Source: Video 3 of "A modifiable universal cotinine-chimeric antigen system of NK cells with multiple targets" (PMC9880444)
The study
The authors engineered the human natural killer line NK92 with a receptor that binds cotinine (α-Cot-NK92). Cotinine-tagged binders (conjugators) against HER2 (α-HER2-Cot) or EGFR (ZEGFR-Cot) are meant to link these cells to tumour cells.

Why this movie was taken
To follow individual contacts between α-Cot-NK92 cells and AU565 human breast cancer cells (HER2+ EGFR+), co-cultured on anti-CD44-coated glass with or without a conjugator. The condition in this file is not labelled, so which conjugator, if any, is unsure. Single-panel fluorescence time-lapse, apparently over a grey transmitted-light image. LysoSensor Green labels acidic granules in NK cells; CellTrace Far Red DDAO-SE labels AU565 cells (presumably shown blue); propidium iodide in the medium marks dead cells (presumably red). 73 frames; no clock or scale bar is printed, and the frame interval is not stated. The paper scored co-cultures at 2, 4 and 6 h.

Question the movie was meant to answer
How do the NK cell, its green-labelled granules and the AU565 cells behave over time when they meet?

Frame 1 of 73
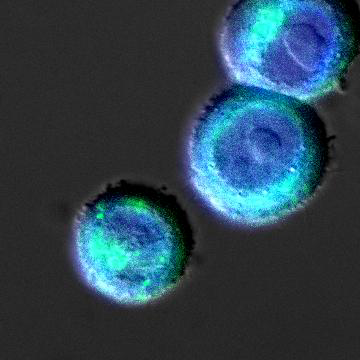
The experiment pairs a killer cell with its prey. α-Cot-NK92 cells carry a receptor for cotinine, so they should recognise AU565 breast cancer cells only when a cotinine-tagged binder bridges the receptor to HER2 or EGFR. In NK cells generally, such engagement builds a synapse: actin reorganises, acidic lytic granules gather at the centrosome and move to the contact, and perforin and granzymes are released into the gap. Perforin damage or later death lets propidium iodide into the target. The movie asks whether granules and target follow that course; whether a conjugator is present here is unknown.

At the start, all three cells look alive: they are rounded, with intact outlines, and none has taken up propidium iodide. Two large cells are pressed together, with big nuclei and prominent nucleoli, and carry DDAO, so they are most likely AU565. The smaller, separate cell has a ruffled edge and a cluster of LysoSensor-rich compartments plus scattered vesicles, but it too carries DDAO signal, so I would not call it an NK cell yet. LysoSensor also appears in the larger pair, probably because free dye enters tumour lysosomes, or through channel overlap. No NK–tumour synapse can be identified yet.

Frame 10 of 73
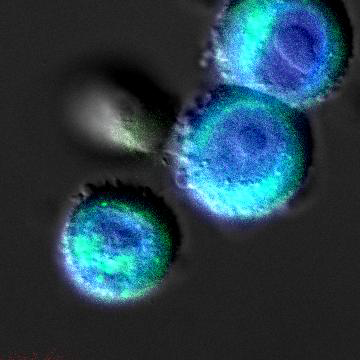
An NK cell has found the tumour cells and turns its killing machinery on one of them. It lacks DDAO and packs its LysoSensor-rich granules into one mass, so the smaller DDAO-positive cell is most likely a third AU565 cell, settling my earlier doubt. It was probably the LysoSensor-bearing body that passed around the middle AU565 cell out of focus in frames 2-6. In frame 8 it still looks migratory, squeezing along the middle cell with a ruffled front ahead and its granules trailing, pointed at the smaller cell. One frame later it has rounded up with its granules massed against the middle cell. This move from the rear to the contact fits centrosome-led granule polarisation to a synapse, which NK92 cells also show with other targets (PMC7358009), though release is not visible.

By frame 10 the NK cell has lifted out of focus, tapering toward its target, whose facing membrane now carries small blebs; the upper AU565 cell also roughens on that side. Perforin-driven calcium entry and membrane repair could cause this, as could mechanical pulling. No tumour cell has taken up propidium iodide, so none has visibly lost its membrane barrier.

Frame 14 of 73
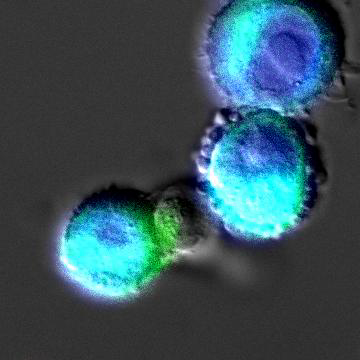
The NK cell appears to have moved on to a second target while the first begins to die. Its granules were massed against the middle AU565 cell in frame 11, but by frame 12 they faced the smaller AU565 cell. By frame 14 the NK cell had pressed against that cell with its granules along the contact, probably as its centrosome turned toward the new synapse. This looks like the serial engagement known from other NK cells.

The middle AU565 cell kept deteriorating after the granules turned away. Its blebs spread from the contact side around most of its surface, its body shrank, its nucleus lost its clear outline, and its junction with the upper cell narrowed. Granzyme-triggered, actomyosin-driven apoptotic contraction would explain this better than the pulling I considered earlier, and could concentrate the dyes in its brightening cytoplasm. It still excludes propidium iodide, so gross membrane rupture has not occurred. The upper AU565 cell's surface has smoothed, arguing against a lasting injury there.

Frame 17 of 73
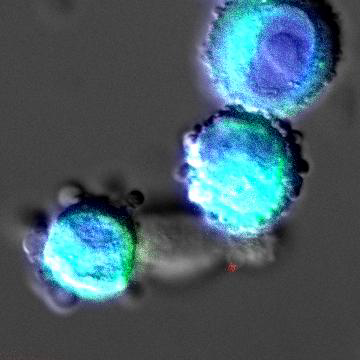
The second target now responds as the first did, and about as quickly. The smaller AU565 cell puts out small protrusions along its free edge in frame 15, one frame after the NK cell pressed its granules against it; the middle cell likewise blebbed one frame after the granules massed there. Balloon-like blebs appear by frame 16, and by frame 17 they surround much of the cell, including the side away from the NK cell, while its body shrinks slightly. This is a cell-wide response rather than local pulling. Perforin-granzyme delivery could cause it, with membrane lifting off a contracting cortex; the pale blebs hold little DDAO-stained cytoplasm. Death-receptor signalling is an alternative, although in other NK cells killing through Fas ligand is slow (PMC5216932).

The NK cell stays attached but stretches back beneath the middle AU565 cell, ending in a ruffled edge. Its granule signal fades, though defocus could explain that as well as release.

The middle cell's blebs persist and coarsen. The upper cell's rim roughens again while its nucleus stays crisp, so my case against lasting injury there is weaker. Propidium iodide marks only a speck outside the tumour cells, so both blebbing targets still exclude it.

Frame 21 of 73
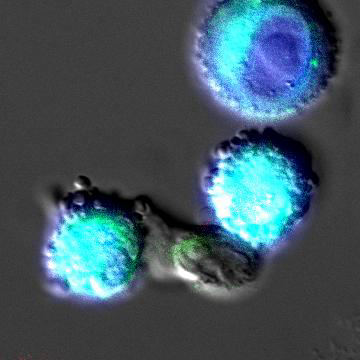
The NK cell holds both damaged targets and shuttles its granules between them without yet settling on either. The granules leave the smaller AU565 cell and sit mid-body in frame 18, come close to the middle cell in frame 19, and form one bright cluster between the targets as the NK cell rounds up in frame 20. By frame 21 the NK cell stretches again, still tethered to the smaller cell, and its looser granules lie on the side of its nucleus that faces that cell. This could be its centrosome swinging between two synapses, though whole-cell shape change would also carry the granules along. Their return to brightness shows that the fading I noted at frame 17 was at least partly defocus, not emptying.

The middle cell loses its remaining nuclear outline and separates from the upper cell, probably through weakened adhesion plus NK pulling. The smaller cell's balloon blebs give way to smaller ones, so its cortex can probably still contract. The upper cell keeps a crisp nucleus. The propidium iodide speck beside the NK cell brightens, then vanishes, probably debris; neither target fills with the dye.

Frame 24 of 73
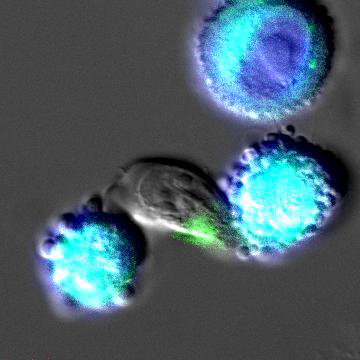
The NK cell has turned back on its first target, with its granules now between its nucleus and the middle AU565 cell. In frame 21 they lay on the side facing the smaller AU565 cell. By frame 22 a granule-bearing lobe reaches under the middle cell while the nucleus sits toward the smaller one, and by frame 24 the granules form a compact cluster just behind the middle cell's contact. This change of side relative to the nucleus favours centrosome repolarisation over passive carriage, although the whole cell could have rolled. A second hit could add to the earlier damage, but release is not visible.

The NK cell's link to the smaller AU565 cell thins to a narrow tether. That target condenses, loses its last nuclear outline and grows coarse blebs again, so it keeps dying without granules at its contact. The middle cell is pulled farthest from the upper cell in frame 22, to a gap of about a quarter of a cell width crossed by a fine thread, probably a retraction fibre, and then swings partway back by frame 24. The upper cell's rim smooths and its nucleus stays crisp. Both targets still exclude propidium iodide, consistent with apoptosis before membrane rupture.

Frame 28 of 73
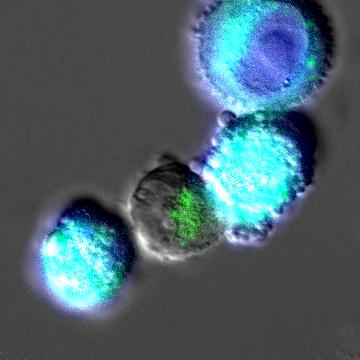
The NK cell commits its body to the middle AU565 cell and builds a broader synapse there. It draws in its stretched rear and tapered tether, rounding up by frames 26-28, while its contact flattens into a wide face. Its granules stay on that side of the nucleus, spreading from a compact cluster into a band parallel to the contact. A granule-poor zone, perhaps actin-rich, still separates them from the membrane, so they are polarised but not clearly docked, and release remains unseen.

The middle cell loses visible blebs where the NK cell presses on it but keeps them elsewhere. It also swings back against the upper cell by frame 26, so their separation was reversible; NK traction or recoil of the retraction fibre could explain this.

The smaller AU565 cell loses its coarse blebs by frame 28 and stays rounded without a visible nucleus. Its cortical contractions have probably subsided, perhaps as ATP falls, rather than the cell recovering. Both targets still exclude propidium iodide, and the upper cell's nucleus stays crisp.

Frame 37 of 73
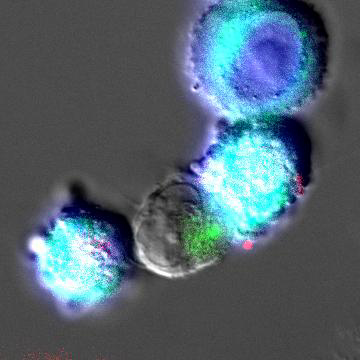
Both dying targets begin to lose their membrane barrier, while the NK cell keeps its granules trained on the middle AU565 cell. On that cell propidium iodide first appears faintly at the rim in frame 29, and by frame 33 it marks spots at both edges of the synapse and on the far side. The spots at the synapse's lower edge and far side persist, while the one at its upper edge waxes and wanes. Leaky blebs exposing RNA or DNA would explain this, though stained debris could also adhere. Because one spot lies opposite the NK cell, perforin pores at the synapse cannot be the whole cause, and the dye has not filled a nucleus.

The smaller AU565 cell starts to leak at almost the same time. Its internal propidium iodide signal rises from about frames 31-32, mainly in the half nearer the NK cell, and roughly doubles by frame 37, although no granules have faced it for many frames. The upper cell shows no such rise and keeps its crisp nucleus. The smaller cell also sprouts new protrusions by frame 37, so I was wrong that its contractions had probably ended.

The NK cell spreads beneath the middle target in frame 31, pushes a lobe outward in frame 32 and rounds up by frame 33. Its granules come closest to the contact around frames 32 and 37 but back off between, so docking is not sustained and release remains unseen.

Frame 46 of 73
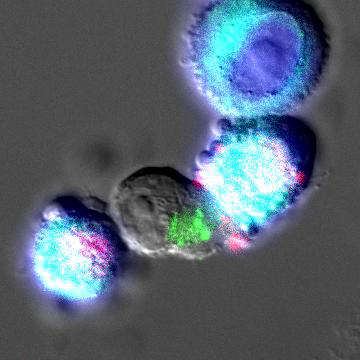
The smaller AU565 cell keeps losing its membrane barrier, well after the NK cell turned its granules away. The internal propidium iodide signal that began near frame 31 climbs steadily from frame 37 to 46, mostly within one region on the side facing the NK cell. This slow, confined rise suggests a gradual leak staining RNA or condensed chromatin, as in secondary necrosis after apoptosis, rather than sudden rupture. A thin process ending in a small bulb extends from the cell around frame 42, perhaps a retraction fibre or an apoptotic protrusion.

The middle AU565 cell leaks at more places: propidium iodide keeps recurring at the synapse's upper edge, patches at its lower edge enlarge from frame 43, and the signal also rises gradually through the interior. The dye still fills no recognisable nucleus, so leaky blebs or stained fragments remain possible.

The NK cell keeps its granules on the middle target's side despite a brief protrusion at frame 39 and a visible gap from the smaller cell at frame 43. By frame 46 it stretches between both again, granules still bright, so it is not visibly depleted. The upper cell keeps its crisp nucleus.

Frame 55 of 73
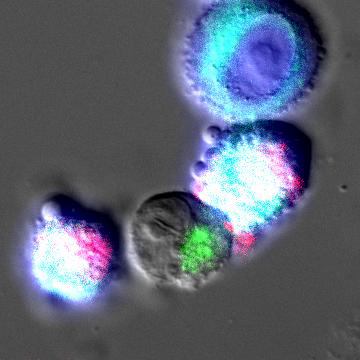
Both damaged AU565 cells are leaking more widely, moving from patchy permeability toward secondary necrosis. In the smaller cell, propidium iodide strengthens on the side that had faced the NK cell and spreads across much of the body, although no granules point at it. In the middle cell, the dye broadens along the side opposite the synapse and increasingly overlaps the other dyes through the interior. The gradual rise suggests progressive membrane failure, probably as ATP and repair run down, with RNA and DNA binding the dye. Neither cell shows a distinct stained nucleus.

The stain at the synapse's lower edge resolves into rounded bodies at frame 47, favouring leaky blebs or apoptotic bodies over loose debris.

The NK cell separates from the smaller target and rounds on the middle one, sending out brief protrusions at frames 47 and 53. Its granules stay bright on that side, but mostly behind a granule-poor zone. DDAO haze there probably reflects overlap with the target, though membrane uptake (trogocytosis) is possible. The upper AU565 cell keeps a crisp nucleus and excludes propidium iodide.

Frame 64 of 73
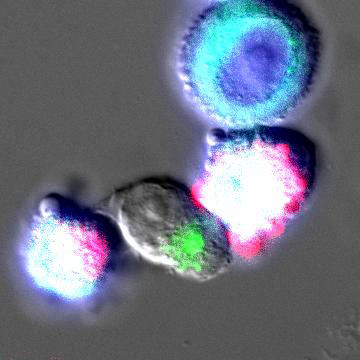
The middle AU565 cell has now overtaken the smaller one in losing its barrier: propidium iodide rises steadily from frame 55 to 64 until it overlaps the other dyes through nearly the whole interior and edges most of the body, including the synaptic face. The stained bodies at its lower edge enlarge, while most unstained blebs beside the contact are lost or obscured. This fits apoptosis passing into secondary necrosis, with failing membrane exposing RNA and DNA; saturated signal hides whether the nucleus itself is stained. The smaller cell changes little, so its leak may be nearing a plateau.

The NK cell excludes propidium iodide and stays on this leaking target. In other NK cells a dying target helps release, because blocking target caspases prolongs contact (PMC6122987), yet some stay attached after lysis (PMC1828617) and the related NK92-MI line often holds targets for over an hour (PMC5216932). Long holding may therefore be a habit of this line or reflect strong adhesion. Its granules loosen and recompact but stay between its nucleus and the target, without clear docking or depletion. It repeatedly sends a thin process toward the smaller cell, yet no granules follow. The upper AU565 cell keeps its nucleus and excludes propidium iodide.

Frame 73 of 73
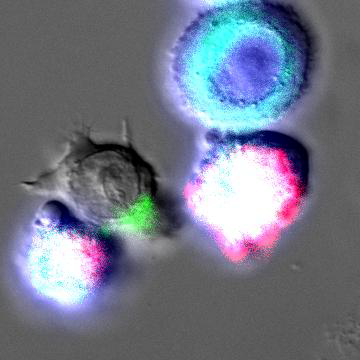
The NK cell finally lets go of the dead middle AU565 cell and switches from a synapse-holding shape to a migratory one. Through frame 70 it probes along the target's edge and rounds up again with its granules on the contact side. In frame 71 it extends a process away from the target, and by frame 73 a clear gap separates them. It now spreads pointed protrusions past the smaller AU565 cell, nucleus ahead and granules behind, as in other migrating lymphocytes, whose centrosome trails the nucleus. Loss of adhesion as the target fails probably permits this. The granules touch the smaller cell's side but are not massed there, so a renewed attack is unproven.

The cell leaves with bright granules, so partial release is possible but wholesale depletion is not evident. Its detached body lacks the DDAO haze, favouring optical overlap over trogocytosis. Propidium iodide remains at the abandoned face and plateaus in both targets, while the upper AU565 cell still excludes it.

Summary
An NK cell kills by adhering to a target, turning its acidic granules toward the contact and releasing perforin and granzymes, which usually trigger apoptosis; it can also kill through death receptors. Times are frame numbers, because the interval is unknown; if the clip spans the paper's 6 h, a frame is about 5 min. Here one NK cell, probably α-Cot-NK92, massed its granules against the middle AU565 cell by frame 9. It turned them to the smaller AU565 cell by frames 12-14, shuttled them between the two (frames 18-21), then settled on the middle one from frame 22. Both targets shrank, blebbed and lost nuclear outlines while still excluding propidium iodide (frames 10-28). Patchy dye appeared on the middle cell from frame 29, and a steady rise inside the smaller cell from about frame 31. By frame 64 dye overlapped most of the middle cell, consistent with apoptosis passing into secondary necrosis. The NK cell held this target until about frame 70, then left with bright granules and a migratory shape by frame 73. The upper AU565 cell, against which granules never massed, kept its nucleus and excluded the dye.

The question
The movie answers the question partly. It clearly shows the behaviour of one NK cell: granules face the middle target (frames 9-11), the smaller one (12-17), then, after shuttling, the middle one again (22-70). The targets' course is also clear: blebbing at frames 10-17, dye entry from frames 29-31, and broad staining by frames 64-73. The order of contact, granule turning and injury supports NK killing, but release was never seen and LysoSensor cannot report it. Contact and granule turning alone do not prove a hit: in the companion clip Video_1, also unlabelled, NK cells repeatedly brought granules to a tumour cell that neither blebbed, shrank nor took up dye over 73 frames. That survival also makes spontaneous death here less likely, though there is no target-only control. One NK cell and an unlabelled condition cannot show whether a cotinine conjugator, HER2 or EGFR drove the contacts, or NK92's natural cytotoxicity did.

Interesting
1. Each target blebbed about one frame after granules were pressed against it, and the smaller cell kept dying after they turned away. A brief hit may suffice, and such speed favours granules over Fas ligand, which kills slowly in other NK cells (PMC5216932). I am fairly confident of the order, less of the cause. Imaging perforin release (LAMP1-pHluorin), target calcium, and granzyme B and caspase-8 reporters together, with perforin-deficient NK cells as control, would test it.

2. The NK cell returned to the already blebbing middle target and stayed until dye staining was extensive. Strong receptor adhesion might delay detachment and slow serial killing, but the related NK92-MI line often holds targets for over an hour without such a receptor being involved (PMC5216932). The long hold is clear, its cause a guess. Varying conjugator dose or adding free cotinine, and measuring dwell time against target caspase activity, would test it.

3. Both targets began to leak within about three frames of each other, although the smaller was hit later and then left alone, so membrane failure seems to follow the targets' own death programme rather than continued attack. The upper AU565 cell survived beside its dying neighbour, suggesting that killing stayed confined to engaged cells. Confidence is low from so few cells; resistance or too short a movie could explain the survivor. Tracking many touching pairs with caspase reporters and HER2/EGFR staining would separate these explanations.

